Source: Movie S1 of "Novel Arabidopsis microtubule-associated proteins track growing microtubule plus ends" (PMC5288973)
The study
The authors examine GPT1 and GPT2, two homologous candidate microtubule-associated proteins without known functional domains. They test microtubule binding in vitro and in onion cells, and film GFP fusions in living Arabidopsis seedlings.

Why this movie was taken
It is part of the basic description of where GPT1 is in interphase cells, where single cortical microtubules can be followed. It shows root epidermis of a transgenic seedling without the eb1 or spr1 mutations used elsewhere in the paper. Magenta is mCherry-TUB6 (a β-tubulin that labels cortical microtubules); green is GFP-GPT1, expressed from the constitutive 35S promoter. Single merged panel, spinning disk confocal, 60x objective. The two channels were taken one after the other, so they are slightly offset in time. The methods give 2 s between images for interphase cells; no clock is printed. 151 frames. The scale bar is 5 µm in the matching figure panel, presumably the same here.

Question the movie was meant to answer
Where is GFP-GPT1 relative to the cortical microtubules, and does its distribution change over time as the microtubules change?

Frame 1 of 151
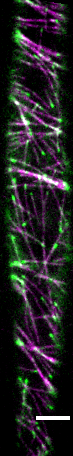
The outer cortex of a root epidermal cell carries a microtubule array built without a centrosome. Plant microtubules are known to start at scattered sites along the plasma membrane, grow and shrink mainly at their plus ends, lose tubulin more slowly at their minus ends, and join bundles when they meet at shallow angles. The array guides cellulose deposition, and so growth direction, while associated proteins tune its end dynamics and bundling. The movie asks whether GPT1 stays with the polymer as it turns over, and on which part: the whole lattice, bundles, or one end.

At the start the array is well populated but loosely ordered, with mCherry-TUB6 marking transverse, oblique and nearly lengthwise microtubules that cross often. GFP-GPT1 is unevenly distributed over it: short, intense patches, several at apparent microtubule tips, stand out against weaker signal along the sides, and both markers are strong on some thick, probably bundled, segments and at crossings. This suggests end enrichment plus some lattice binding, the latter perhaps increased by 35S expression. One frame cannot tell growing from shrinking or paused ends, and sequential capture may slightly displace GPT1 from moving tips, so patch motion is the test.

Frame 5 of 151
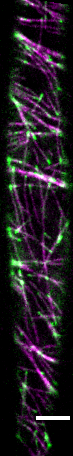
Several cortical microtubules are probably growing, with GFP-GPT1 travelling on their advancing ends. In the middle of the cell, a GPT1 patch moves steadily along a nearly lengthwise track toward the thick bundle, and another follows on a neighbouring track. Other patches run the opposite way, while the main mCherry-TUB6 bundles stay almost still, so neither cell drift nor sliding of the whole array explains the motion. Taking 2 s intervals and the assumed scale, clear examples cover roughly 1 to 1.5 µm in 8 s. That pace is brisk but compatible with plus-end growth, and faint polymer extends behind some patches.

A bright patch also shifts along the thick bundle itself, so some of the signal I attributed to lattice binding there is probably a tip growing within the bundle. Weak signal along many sides remains, so GPT1 probably binds the lattice too. Transport along existing microtubules remains possible until TUB6 clearly lengthens behind a patch, or the patch fades when its end stops or shrinks.

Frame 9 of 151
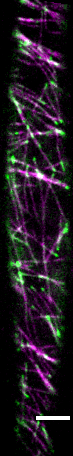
GPT1 continues to ride tips that are probably growing, and polymer now appears behind some of them. In the upper middle of the cell, a GPT1 patch moves away from an oblique microtubule while the short segment between them lengthens. This may be a young branch, though its birth was not seen. A longer diagonal microtubule also extends a GPT1-capped end by roughly 1.5 µm in 8 s. Both favour tip tracking over cargo transport.

The array's crossings do not necessarily stop these ends. One patch reaches the thick bundle at a steep angle and emerges on the far side, while another follows and arrives at the bundle. In other plant cells, steep encounters often end in crossover and shallow ones in bundling.

A strong overlap of GPT1 and TUB6 persists where an oblique microtubule meets the bundle, so some GPT1 probably binds lattice or overlap, beyond the growing tips. Whether GPT1 leaves a shrinking end remains untested.

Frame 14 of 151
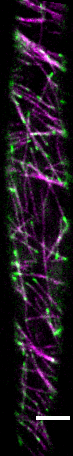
GPT1-marked ends are adding polymer across the array. Just above the thick bundle, a GPT1 patch grows away from it by about 1.5 µm in 10 s, with thin TUB6 polymer behind. Two other patches run the opposite way, toward the bundle, along one oblique track at similar spacing, so this "filament" probably holds at least two parallel microtubules, and growth directions are mixed in this small area. Another patch leaves the nearby transverse microtubule at a steep angle, drawing out faint polymer: a new branch, or an end crossing over.

Lower down, a transverse microtubule lengthens sideways at a steady 7 µm/min or so until it reaches a lengthwise one. Its tip GPT1 flickers from image to image without any change of pace, so a momentarily dim tip does not show that growth has slowed. A thin transverse microtubule above it has mostly disappeared with no clear GPT1 patch on the retreating polymer, as expected if shrinking ends lack GPT1, though it could have left focus.

The overlap on the thick bundle that had stayed in place now breaks up: a patch leaves it along the oblique microtubule and mostly TUB6 remains. It was probably largely a tip, which weakens my case for stable overlap binding.

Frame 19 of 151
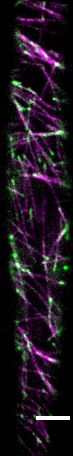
Growing ends keep carrying GPT1 through the array's crossings. In the middle of the cell, a GPT1 patch on an oblique microtubule reaches a lengthwise one and emerges on its far side without lasting loss of signal, probably a crossover. Several other patches advance together from the transverse microtubule toward the thick bundle, while a few between them, and others near the cell's side, grow the opposite way, so neighbouring polymers share a direction only in part. Successive patches also climb the same bundle along the cell's side, which suggests several similarly oriented microtubules in it.

The lengthwise microtubule below the thick bundle draws back from it, losing roughly 1.5 µm in the last 6 s or so, with no GPT1 patch at the receding end. That pace suits a shrinking plus end better than a slowly losing minus end, so this is the best sign so far that GPT1 is selective for growth.

One side-bundle junction stays rich in both markers while patches leave it, so overlap binding, or repeated starts of growth there, remains possible. The fastest patches cover about 2 µm in 10 s. AtEB1-marked plus ends elsewhere move at about 4 to 8.5 µm/min [PMC1087477], so the assumed timing or scale deserves caution.

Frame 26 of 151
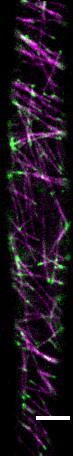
GPT1-capped ends are growing in opposite directions through the same patch of cortex. Just above the thick bundle, one patch advances to the bundle while a near neighbour passes it going the other way. This mixed polarity also argues against bulk drift. Below the bundle, the receding lengthwise microtubule keeps shortening, losing nearly 3 µm more in 14 s, or about 12 µm/min. Its end stays without a GPT1 patch while growing ends nearby are bright, so GPT1 leaves, or never joins, a fast-shrinking end.

Two more patches run obliquely to the cell's side, where GPT1 builds up into an intense cluster. Probably several ends arrive there, pausing or bending over the cell edge and stacking along the line of sight. Another edge patch, lower down, barely moves, so bright GPT1 alone does not prove fast growth.

The thick bundle gains a GPT1-rich, TUB6-poor link to the cell's side. A patch first runs along the bundle and off its end in that direction, suggesting extension, but later patches blend, so growth inward from the edge is also possible.

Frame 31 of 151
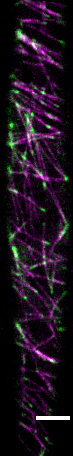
Growing ends meet and pass within a lengthwise bundle in the upper part of the cell. GPT1 first gathers into one compact bright patch there, then separates into two: one continues down the bundle while the other stretches upward. Oppositely growing microtubules are the likely cause, so the bundle probably has mixed polarity, and momentary brightness can simply be two tips overlapping. Just beside it, ends on neighbouring oblique microtubules advance together.

The cell edge looks like a place where ends slow or turn. The intense GPT1 cluster loosens, and signal spreads up along the edge, as expected if arriving ends redirect there. On the opposite edge, an oblique end covers about 1.4 µm in 6 s, then nearly stops beside the thick bundle's end, yet stays GPT1-rich. GPT1 therefore does not leave as soon as an end slows; its loss may lag or need shrinkage.

The GPT1-rich link to the edge dims while the edge spot persists, favouring extension outward from the bundle.

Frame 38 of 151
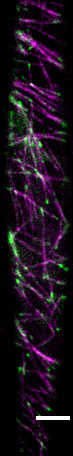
Two GPT1-capped ends now extend one lengthwise line of TUB6 below the thick bundle in opposite directions. The upper end gains roughly 2 µm in 14 s, so the line probably holds antiparallel microtubules. Its upper end lacked GPT1 while it drew back quickly; if it is the same microtubule, that plus end has now been rescued, and GPT1 has returned with growth.

The oblique microtubule nearby keeps a steady pace, adding about 2.3 µm in 14 s with polymer behind its tip. Its GPT1 dims to about half near the end of this stretch while the end moves on, so tip brightness can vary without a change in growth. The end stalled beside the thick bundle behaves differently: it stays in place and loses about two thirds of its GPT1 in 14 s, far more than bleaching takes. GPT1 thus seems to leave a stopped end with a delay of several seconds.

At the cell's side, the GPT1-rich link leaves TUB6 behind as its leading end turns inward, supporting extension and redirection at the edge. On the opposite side, GPT1 gathers at the top of the edge bundle, probably where climbing ends stall. The lower thick bundle loses much GPT1 but keeps its TUB6, further weakening stable bundle binding.

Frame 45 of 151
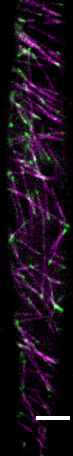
Shrinkage now gives a clearer test of GPT1's preference for growth. In the lower part of the cell, the inward arm of a bent microtubule retreats toward its bend, losing about 2 µm in roughly 10 s, with no GPT1 patch on its receding end. That pace suits a depolymerising plus end better than a slow minus end, though part of the arm may have left focus. A GPT1 spot near the bend stays put and does not ride the retreat.

Meanwhile, within the lengthwise fan above mid-cell, two GPT1-marked ends advance about 2 µm in 10 to 14 s, one along polymer already present, so it is probably growing inside a bundle.

At one edge, the cluster of presumed stalled ends loses most of its GPT1 and its TUB6 thins too, consistent with shrinkage. On the opposite edge, an arriving end brightens the corner, and GPT1 then spreads onto the inward-turning arm, suggesting that a second microtubule follows the same turn.

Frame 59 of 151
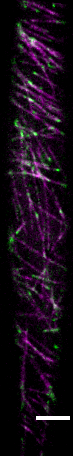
The clearest tip growth so far occurs in the upper-middle cortex. A GPT1-capped end on one oblique microtubule advances about 3.4 µm in 18 s while TUB6 polymer lengthens directly behind it, so GPT1 is riding assembly. Transport along existing polymer would not leave new microtubule behind.

The thick bundle regains GPT1 as its end extends about 2.5 µm toward the cell's side and a second capped end grows parallel above it. This fits a turnover-dependent signal, since GPT1 had left while TUB6 remained. Lower at the edge, a short GPT1-rich segment lengthens inward, probably an end arriving from around the cell's side.

On the bent microtubule, GPT1 leaves the corner and reappears further along the inward arm, supporting a second end following the turn; the arm later shortens or thins without an obvious tip patch.

The upper lengthwise bundle largely disperses while oblique neighbours persist, so this region becomes more co-aligned, probably through selective loss of crossing polymers.

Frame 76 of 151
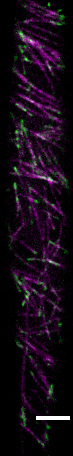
Growing ends now send transverse polymer across the lengthwise microtubules, and GPT1 marks each advance. Low in the cell, a transverse microtubule extends inward from the edge by about 2.5 µm in 22 s, leaving TUB6 behind its GPT1-marked tip, and dims after reaching a lengthwise one. That lengthwise line in turn extends its upper, GPT1-capped end by about 3 µm in 16 s, while another patch runs down its lower part, again suggesting antiparallel polymers. Nearer mid-cell, a second transverse end leaves a junction with the lengthwise fan and grows roughly 2.5 µm; this may be a branch or an end crossing over.

On the bent microtubule, the shortened arm lengthens again with GPT1 at its end. Rescue is possible, but so is a new microtubule following the old track.

The thick bundle's TUB6-rich end briefly has little GPT1 until a patch travels along the bundle into it. This again points to growing tips inside the bundle, rather than stable GPT1 binding, as the main source of its bright overlap.

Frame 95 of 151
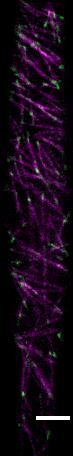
The array is building new polymer faster than its order can settle, and GPT1 stays with the growing ends. In the upper cell, a GPT1-capped end crosses an open stretch of cortex, advancing about 4 µm in 26 s and leaving a long TUB6 microtubule parallel to its oblique neighbours. GPT1 then joins the patches at the cell edge, while the new lattice behind keeps only weak signal, though GFP has bleached so much by now that faint lattice binding would be missed.

At the next oblique microtubule, one GPT1 patch leaves sideways trailing faint polymer that is mostly lost by the end, and another runs lengthwise past the new microtubule. These may be branches or crossovers. Just below, a lengthwise end climbs out of the fan through the oblique set, so the co-alignment I described was only temporary.

The bent microtubule's inward arm thins over about 14 s, then fills again as GPT1-marked ends run down it from the edge. On the opposite side of the cell, a short oblique arm starting at the edge largely disappears within about 8 s with no GPT1 on it, which fits catastrophe, or possibly breakage. The thick bundle also thins, so even prominent bundles turn over.

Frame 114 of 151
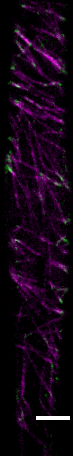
Growing ends go on crossing other microtubules, and the events near mid-cell show that GPT1 stays on the moving end. One lengthwise end carries a bright patch into a transverse microtubule, advancing about 1.9 µm in 12 s. GPT1 emerges weaker on the far side, and TUB6 then extends past the junction, which fits a crossover. The crossing keeps mostly TUB6, again arguing against stable GPT1 binding there.

Nearby, another GPT1-capped end grows toward the cell's side by about 1.4 µm in 12 s with polymer behind it, then slows as it joins other patches. This strengthens the idea that the edge gathers arriving ends.

In the upper oblique bundle, GPT1 first brightens at one end, then appears toward the other and fades, leaving strong TUB6. Successive tips growing inside the bundle would explain this, though the sampling cannot prove that one patch travelled its length. Lower down, a stalled oblique end loses its GPT1 as its polymer thins, probably through depolymerisation. Another end that has reached the edge stays GPT1-rich for over 20 s, so arrest alone does not release GPT1 promptly, unless fresh ends keep arriving there.

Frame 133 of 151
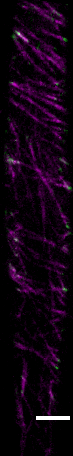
Growing ends keep laying polymer past crossings near mid-cell, while older bundles break up. The lengthwise end that crossed the transverse microtubule continues downward, adding about 2.5 to 3 µm of thin TUB6 in 38 s and nearly reaching the next transverse line. Its GPT1 shrinks to a small spot ahead of the polymer and then becomes hard to see. Whole-cell GFP falls by almost half over the same interval, to about a twentieth of its starting level, most likely by bleaching, so this faintness cannot be read as GPT1 leaving a growing end. A transverse microtubule fades, then polymer re-extends inward from the GPT1-rich edge along the same line and meets the lengthwise ones, by rescue or as a new microtubule on the old track.

Within the upper oblique set, a segment rich in both markers stays almost still for about 26 s before losing both signals. A paused end inside a bundle could explain this, but so could transient overlap binding, which I had discounted too strongly.

The thick upper bundle frays and dims; later GPT1 and TUB6 brighten together at its edge end, probably as fresh ends grow inward. That local rise runs against bleaching. The sparser GPT1 elsewhere does not, and needs no biological cause.

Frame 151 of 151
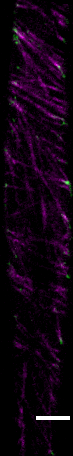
Growing ends are still remodelling the array, and one now turns to join its neighbours. A steep microtubule descends below the thick upper bundle and meets the upper oblique set at roughly 30 to 40°. GPT1 brightens at the meeting point, then moves along the oblique line by about 1.8 µm in 12 s, leaving a bent TUB6 track. This fits zippering into a bundle, unlike the earlier crossovers.

Low at the cell's side, a GPT1-capped end advances lengthwise about 3.4 µm in 24 s with polymer behind it, so GPT1 still marks growth where enough GFP survives. By contrast, a thin oblique microtubule extends inward near mid-cell at about 7 µm/min with no visible tip patch, and thin polymer is still there at the end. Growth without GPT1 is possible, but a weak patch would now fall below what the movie shows. For the same reason, lower transverse polymers that disappear without GPT1 no longer test its absence from shrinking ends. The long-tracked lengthwise end shows no clear net movement.

GPT1 repeatedly refills the persistent upper bundle and edge clusters. Overall, its distribution follows turnover: mostly growing, probably plus, ends, with weak lattice signal. Tip brightness varies, and paused or overlapping ends may explain the lasting edge patches.

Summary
Microtubules in this root epidermal cell are remodelled individually at the cortex, mainly by end growth and shrinkage, while the cell stays in place. Over 5 minutes (timed at 2 s per frame), GFP-GPT1 rides their advancing ends, with directed patches moving at a median of about 8 µm/min in both directions, so neighbouring microtubules have mixed polarity. From 8 to 26 s, polymer already lengthens behind some patches. Ends cross other microtubules (around 36 s and 200 s), and one bends to join a bundle near the end, probably by zippering. One lengthwise microtubule shrinks at about 12 µm/min without a GPT1 patch (about 32 to 56 s), then regrows with one. Other retreats lack a patch too (74 to 84 s, 164 to 172 s), while capped ends add 3.4 µm by 116 s and 4 µm by 188 s. Such turnover disperses some bundles and rebuilds others; an oblique upper bundle persists, changing in thickness. Whole-cell GFP falls smoothly to about 4% of its start and TUB6 to about half. Bleaching is the likely main cause, so late dimming or sparseness is not evidence of GPT1 or microtubule loss.

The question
GFP-GPT1 concentrates on growing microtubule ends, almost certainly plus ends, with weaker signal along the lattice. Its distribution changes as microtubules turn over: patches advance with polymer behind them (frames 9 to 19, 45 to 59, 76 to 95), while shrinking ends carry no evident patch (17 to 28, 38 to 43). Bundles lose GPT1 but keep TUB6, then regain it as ends arrive. This movie cannot mark polarity itself, but in the study's EB1 movie about two thirds of GPT1 spots coincide with EB1 comets, against about one in eight by chance. The answer is clear for growing ends and only partial for the rest: some edge patches stay bright while nearly still, 35S expression may exaggerate lattice signal, and after the first two minutes bleaching hides weak patches and weak lattice binding. Nothing here tests GPT1's function.

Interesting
First, GPT1 gathers repeatedly at the cell's sides (frames 26 to 31, 114, 151). Ends may pause or turn there, or simply stack along the line of sight at the curved edge. In root epidermis, about a quarter of ends meeting a sharp edge have been reported to undergo catastrophe (cited in PMC5812663). I am fairly sure of the accumulation, unsure of its cause. Fast 3D imaging could separate these.

Second, tip brightness and growth are imperfectly linked. One oblique end dims to half and recovers while its pace stays constant (frames 33 to 41), and GPT1 lingers for seconds on a stopped end (31 to 38). GPT1 may follow a lattice state that outlasts growth, or compete for sites at the tip. Confidence is moderate; the late end that grows with no visible patch (132 to 144) is weak evidence because of bleaching. In the study's *eb1* movie, moving GPT1 patches remain but advance about half as far per frame, so EB1 may shape tip behaviour without being strictly needed; cells and arrays differ there. Kymographs at native expression, alongside EB1, would test it.

Third, the upper bundle persists while GPT1 patches repeatedly refill it, so it may be maintained by fresh growth rather than stable filaments. Confidence is moderate to low, because individual polymers are unresolved. Photobleaching marks on TUB6, with end tracking, could measure turnover and polarity.

